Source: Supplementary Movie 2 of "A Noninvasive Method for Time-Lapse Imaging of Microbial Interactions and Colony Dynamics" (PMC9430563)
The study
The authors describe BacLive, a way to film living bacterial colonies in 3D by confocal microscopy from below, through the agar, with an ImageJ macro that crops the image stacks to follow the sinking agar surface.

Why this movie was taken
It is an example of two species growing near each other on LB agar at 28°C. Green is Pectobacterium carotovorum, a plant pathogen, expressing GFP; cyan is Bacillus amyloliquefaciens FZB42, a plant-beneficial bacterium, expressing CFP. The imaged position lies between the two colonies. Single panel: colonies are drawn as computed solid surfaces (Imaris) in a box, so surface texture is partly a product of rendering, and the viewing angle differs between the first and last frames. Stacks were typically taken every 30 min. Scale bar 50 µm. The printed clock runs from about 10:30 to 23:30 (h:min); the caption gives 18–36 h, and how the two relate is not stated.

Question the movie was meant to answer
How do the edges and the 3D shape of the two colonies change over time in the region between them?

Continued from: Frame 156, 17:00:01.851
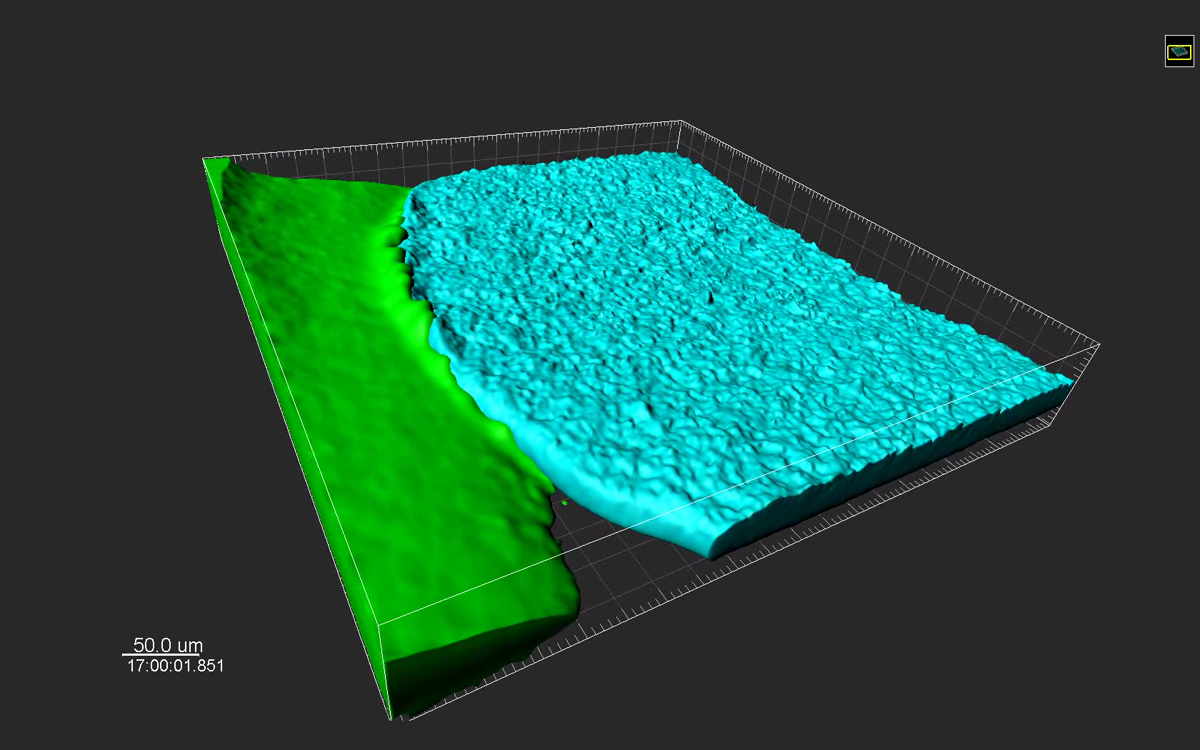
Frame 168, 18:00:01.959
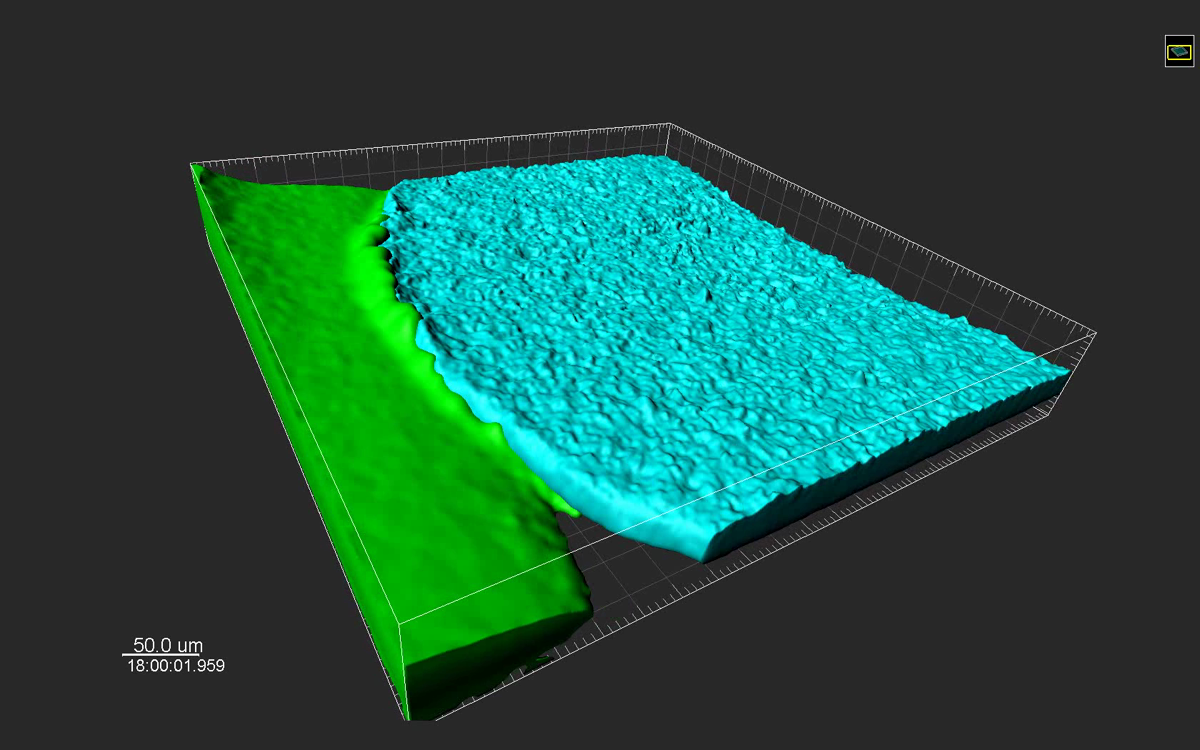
*Bacillus* sweeps on into *Pectobacterium*'s standing edge. Its margin moves about 12 µm at the near cut while *Pectobacterium*'s rim there stays put, and contact runs about 10 µm further along the shoulder. A narrow *Pectobacterium* tongue appears at the *Bacillus* foot by 17:30, about where the lone GFP speck sat, and has broadened by 18:00. It lies on ground inside *Pectobacterium*'s starting line, so it need not be fresh spreading. More likely, the *Bacillus* margin is gathering a thin, previously undetected layer until it is thick enough to register; cells growing or swimming in liquid at that foot are an alternative.

At the near cut a detached GFP patch shows at 17:30, again near the old rim and level with the *Bacillus* base, and is gone by 18:00. This supports a thin layer there near the detection limit. Other fragments lie lower, under *Pectobacterium*'s cut face.

*Pectobacterium*'s ridge broadens around the advancing *Bacillus* crest, consistent with being pushed up. Neither species visibly overruns the other, and *Bacillus* now ends in a steep, blunt margin.

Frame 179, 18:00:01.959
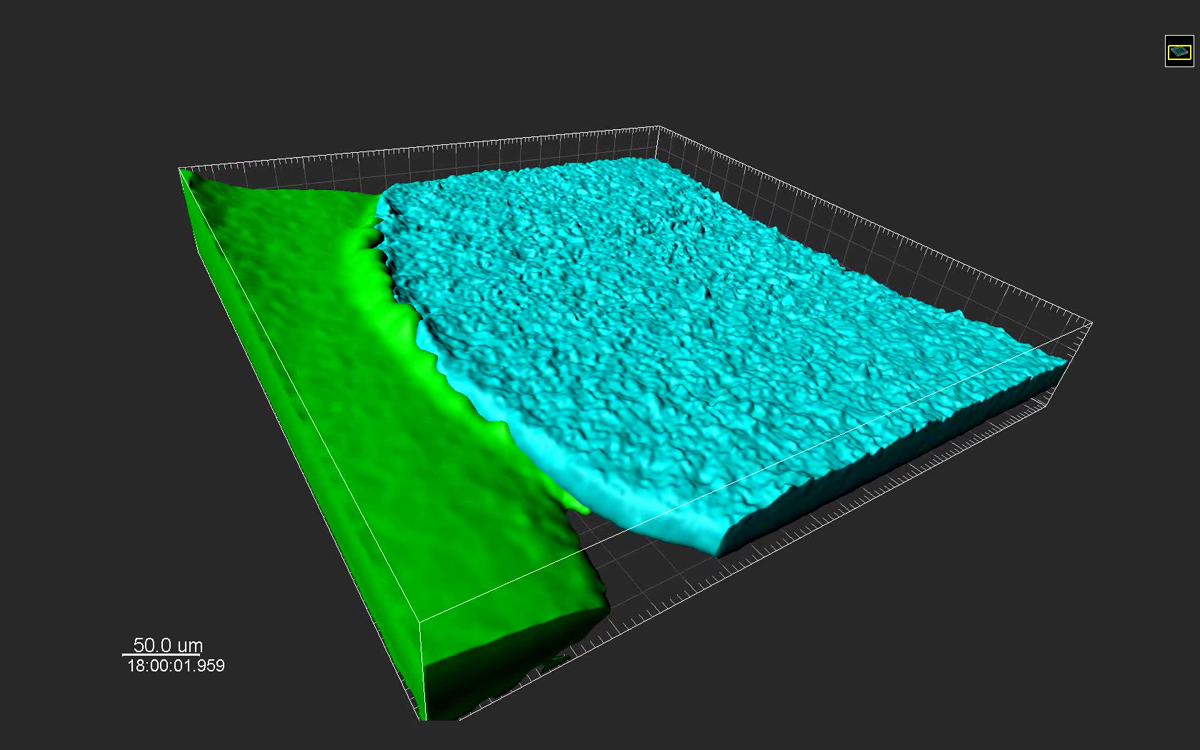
Neither colony grows or retreats here: the clock stays at 18:00, and the same two cell masses are simply turned. The small changes in the width of the gap and in *Pectobacterium*'s outline are therefore perspective.

The new angle supports the last reading of the corner. *Pectobacterium*'s tongue still tapers against the foot of the *Bacillus* shoulder, and apparently bare agar remains beyond it, so the tongue is part of the computed colony shape. The ridge still follows the *Bacillus* crest without crossing it.

At the near cut, *Pectobacterium*'s rim looks undercut, but this is probably not an overhang. The rim sits at about the same level as the base of the *Bacillus* layer, which should mark the agar surface. It is the underside of *Pectobacterium*'s interior that falls below that level, by up to about 15 µm. Blurred signal beneath a bright, thick colony could do that, as could agar sinking under it. The rim's position at the agar can therefore be read here, except for any layer too thin or dim to register.

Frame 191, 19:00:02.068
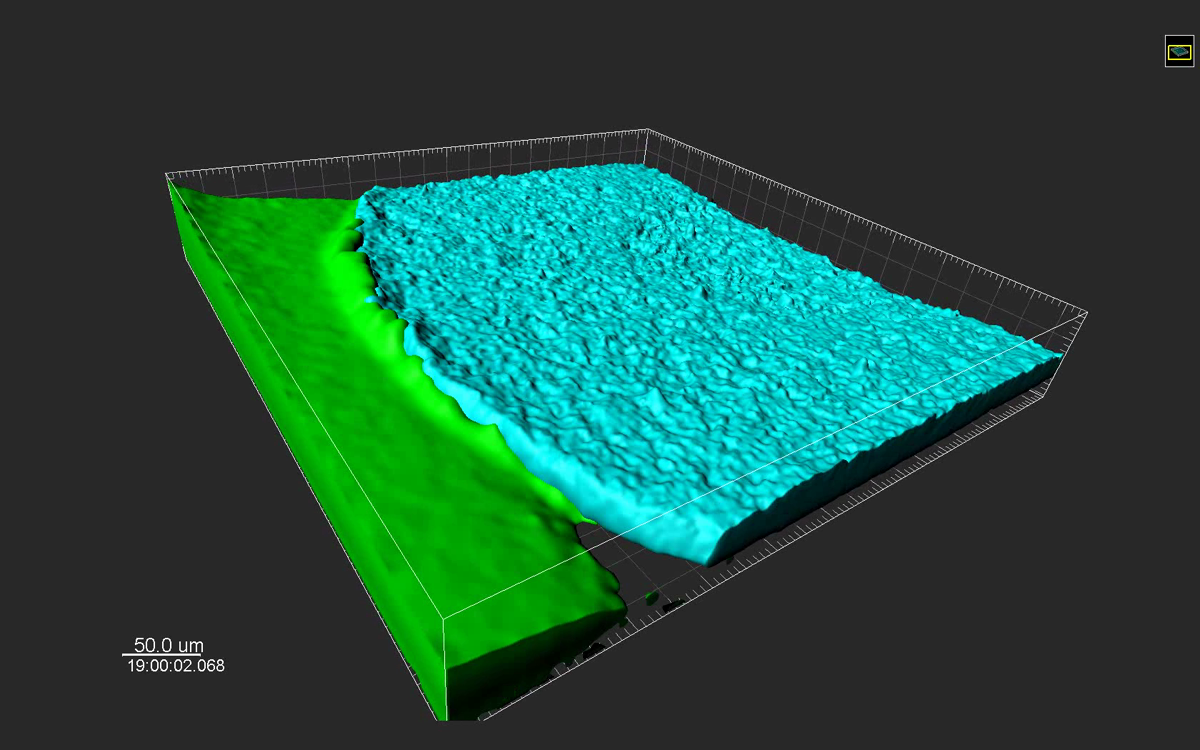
*Bacillus* makes the headway this hour, about 14 µm at the near cut, while *Pectobacterium*'s rim stays where it was. The narrowing of the gap is therefore *Bacillus* growth. *Pectobacterium*'s tongue shrinks to scraps at 18:30 and is back at about its former reach by 19:00. A layer near the detection limit would flicker like this, so the tongue is poor evidence for active spreading.

A GFP speck appears in the gap at 18:30 and again at 19:00, each time near the rim's earlier line and level with the *Bacillus* base. That supports a thin remnant of *Pectobacterium* on the agar. Other specks at 19:00 lie about 10 µm below that level, where no colony should be, so they are more likely noise or stray signal.

At the crest, which has moved further into *Pectobacterium*'s side, a tiny CFP spot now sits on the ridge. It could be a bright *Bacillus* cell or lobe tip at the front, or slight mixing; the border otherwise holds, with *Pectobacterium* still heaped along it.

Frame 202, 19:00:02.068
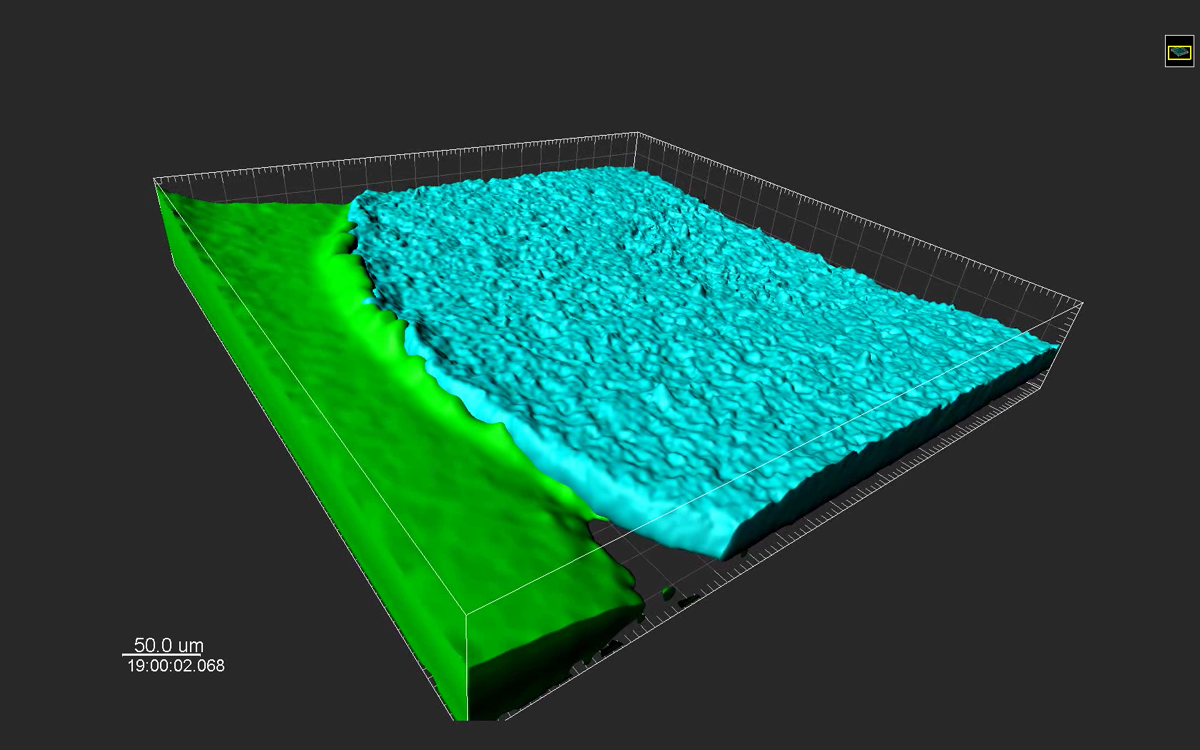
Neither colony grows or retreats here: the clock stays at 19:00 and the same cell masses are only turned, so this is a check on the last readings.

The open gap at the near cut keeps almost the same width through the turn. Perspective from a turn this small therefore adds little, which supports a real narrowing by 19:00, and *Bacillus* is the side that moved. *Pectobacterium*'s tongue still tapers along the *Bacillus* foot and its free edge is still lobed. One GFP fragment stays ahead of the rim at the level of the *Bacillus* base, as a poorly detected layer on the agar would. Others stay well below that level and are more likely noise; a new angle cannot prove either.

The CFP speck stays on *Pectobacterium*'s ridge beside the *Bacillus* crest, so it belongs to the computed surface; a bright *Bacillus* cell, a lobe tip or slight mixing all remain possible.

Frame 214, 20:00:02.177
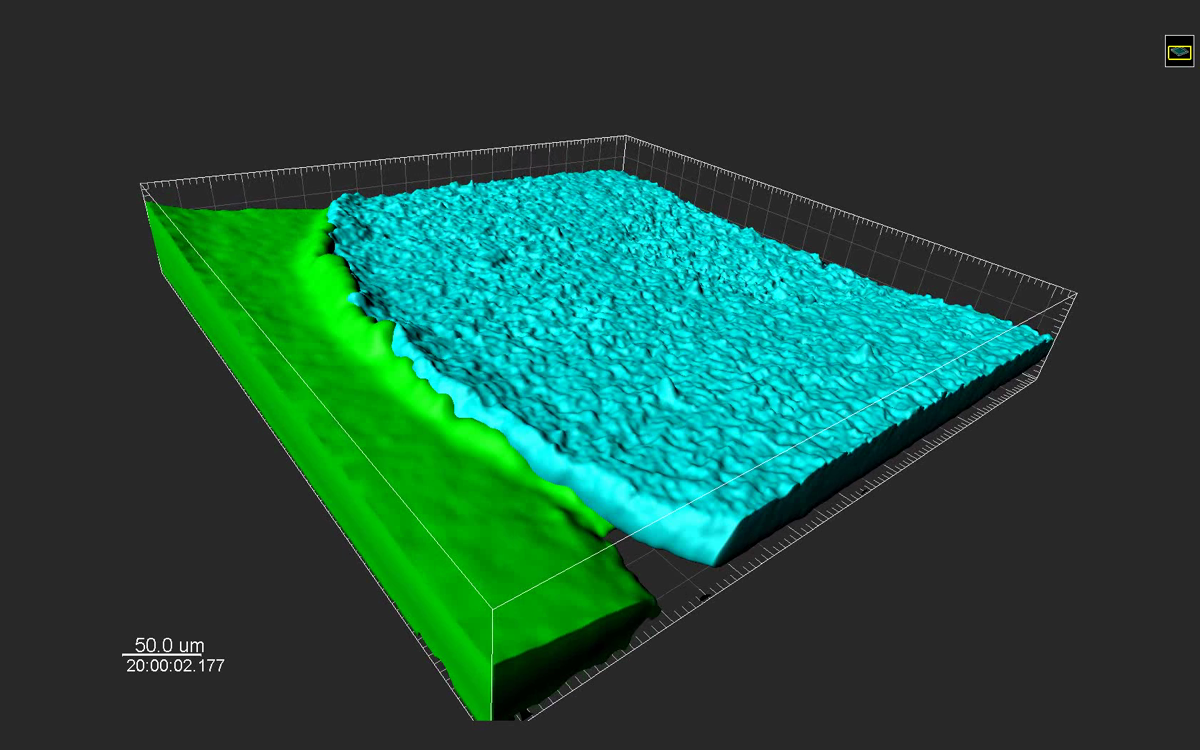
*Bacillus* does all the advancing this hour. At the near cut its margin moves about 14 µm into the gap, over both half hours, while *Pectobacterium*'s detected rim draws back by about 5 µm. *Bacillus* cells near the rim are therefore probably still dividing and pushing outward at an undiminished pace, while *Pectobacterium* holds no more ground than before. Nutrient shortage, *Bacillus* secretions or fading GFP could lie behind that.

Beside the *Bacillus* shoulder, *Pectobacterium*'s tongue thickens and the seal creeps slightly further as the *Bacillus* foot moves into it. Its free edge is less lobed by 20:00.

Most GFP specks disappear without any rim reaching them, so they are either noise or a layer too thin to register steadily.

The CFP spot at the crest has become a knob that appears continuous with the *Bacillus* margin and moves forward with it, favouring a *Bacillus* cell or lobe at the front over mixing. *Pectobacterium*'s ridge persists beside it, and neither species visibly lies over the other.

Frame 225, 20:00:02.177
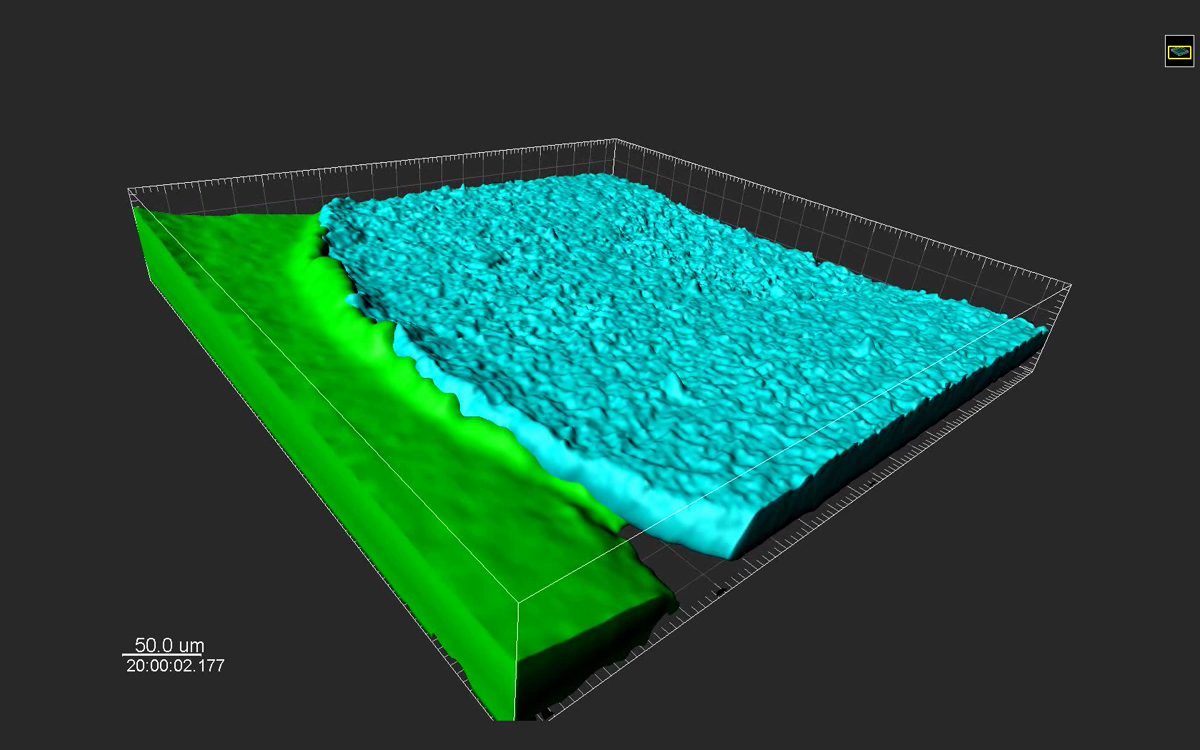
Neither colony grows or retreats here: the clock stays at 20:00 and the same two cell masses are only turned, so this again tests the last readings.

The gap at the near cut stays about as wide through the turn. A change of angle this small therefore does not account for the roughly 14 µm that *Bacillus* gained. *Pectobacterium*'s tongue still lies against the foot of the *Bacillus* shoulder, and its ridge still follows the crest, so cells pushed up by an advancing *Bacillus* margin, perhaps with some local growth, remains the likely picture.

*Pectobacterium*'s cut face still rises from its deep interior underside to a rim near the level of the *Bacillus* base. The rim thus appears to rest on the agar rather than overhang it, although a thin or dim layer could still lie ahead of it undetected. The CFP knob keeps its place against the *Bacillus* margin, which still favours a cell or lobe at the front, but this view does not exclude slight mixing.

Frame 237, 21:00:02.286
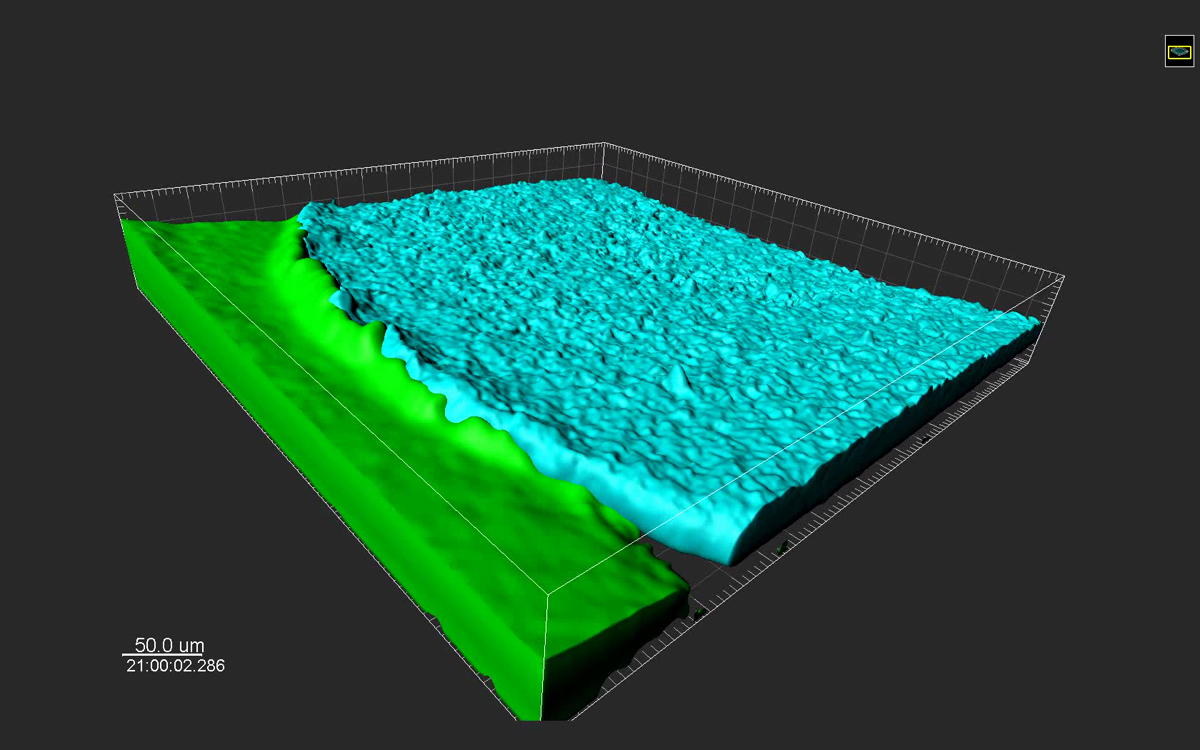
*Bacillus* again makes the headway at the near cut, about 11 µm, while *Pectobacterium*'s rim there slips back about 3 µm, so the gap narrows by roughly 8 µm. This fits continued *Bacillus* division against a neighbour that is not spreading. Beside the *Bacillus* shoulder, contact reaches a little further as the *Bacillus* foot closes on *Pectobacterium*'s tongue, and small teeth return to *Pectobacterium*'s free edge.

At the crest, the border becomes more deeply scalloped while the whole front keeps moving into *Pectobacterium*'s side, by roughly 7 µm this hour. *Bacillus* lobes, one clearly larger by 20:30, press into a broader, bumpy *Pectobacterium* ridge, suggesting that *Bacillus* pushes forward unevenly and the softer or slower neighbour fills the notches. Neither spreads visibly over the other. The CFP knob now looks like one of these lobes, further weakening mixing.

Low GFP specks return only at 21:00, one beside the *Bacillus* cut face. It lies about 10 µm below the *Bacillus* base, so noise or stray signal is more likely than cells beneath *Bacillus*.

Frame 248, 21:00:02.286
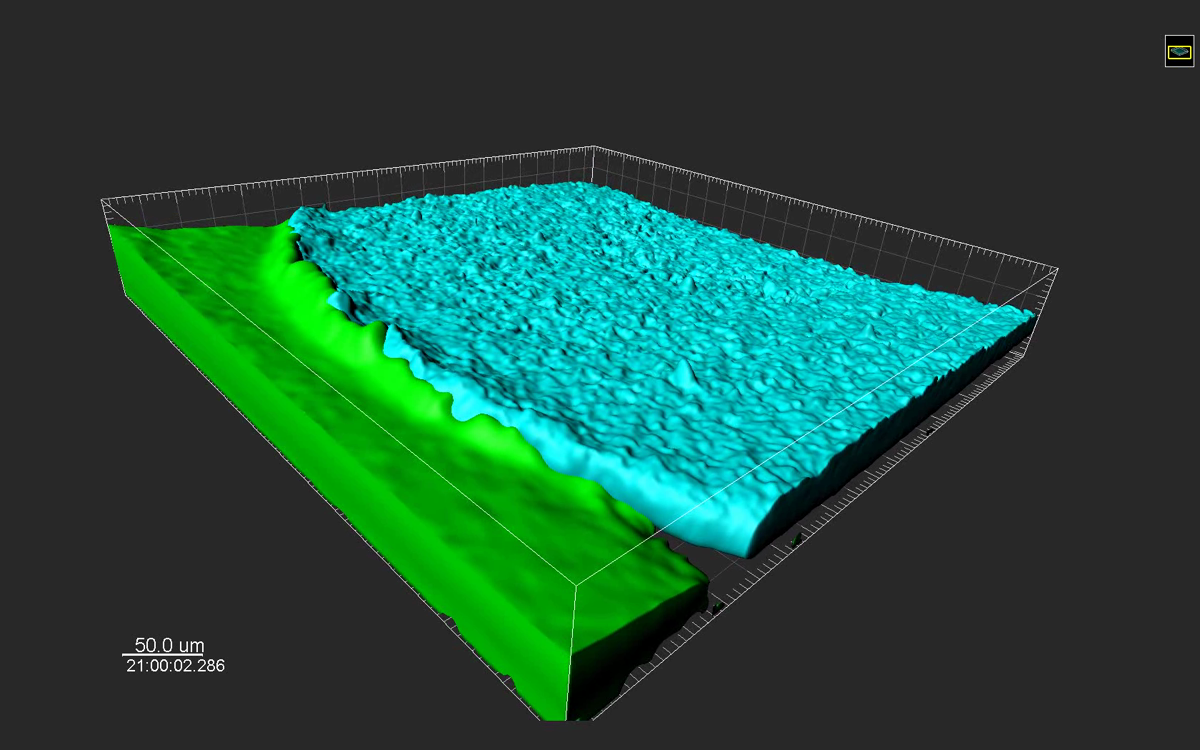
Neither colony grows or retreats here: the clock stays at 21:00 and the same two cell masses are only turned, so this tests the last readings.

The gap at the near cut stays about equally wide, so a turn this small adds little to the roughly 8 µm narrowing, which came from *Bacillus*. The *Bacillus* lobes still fit into notches in *Pectobacterium*'s ridge. That supports real interlocking of the computed surfaces, probably because *Bacillus* pushes forward unevenly against the heaped *Pectobacterium* cells, with neither visibly spreading over the other.

The GFP speck beside the *Bacillus* cut face keeps its place about 10 µm below the base of the *Bacillus* layer. *Pectobacterium* cells there would have to lie in the agar, and nothing visibly links the speck to their colony, so stray signal or noise is more likely than invasion beneath the neighbour.

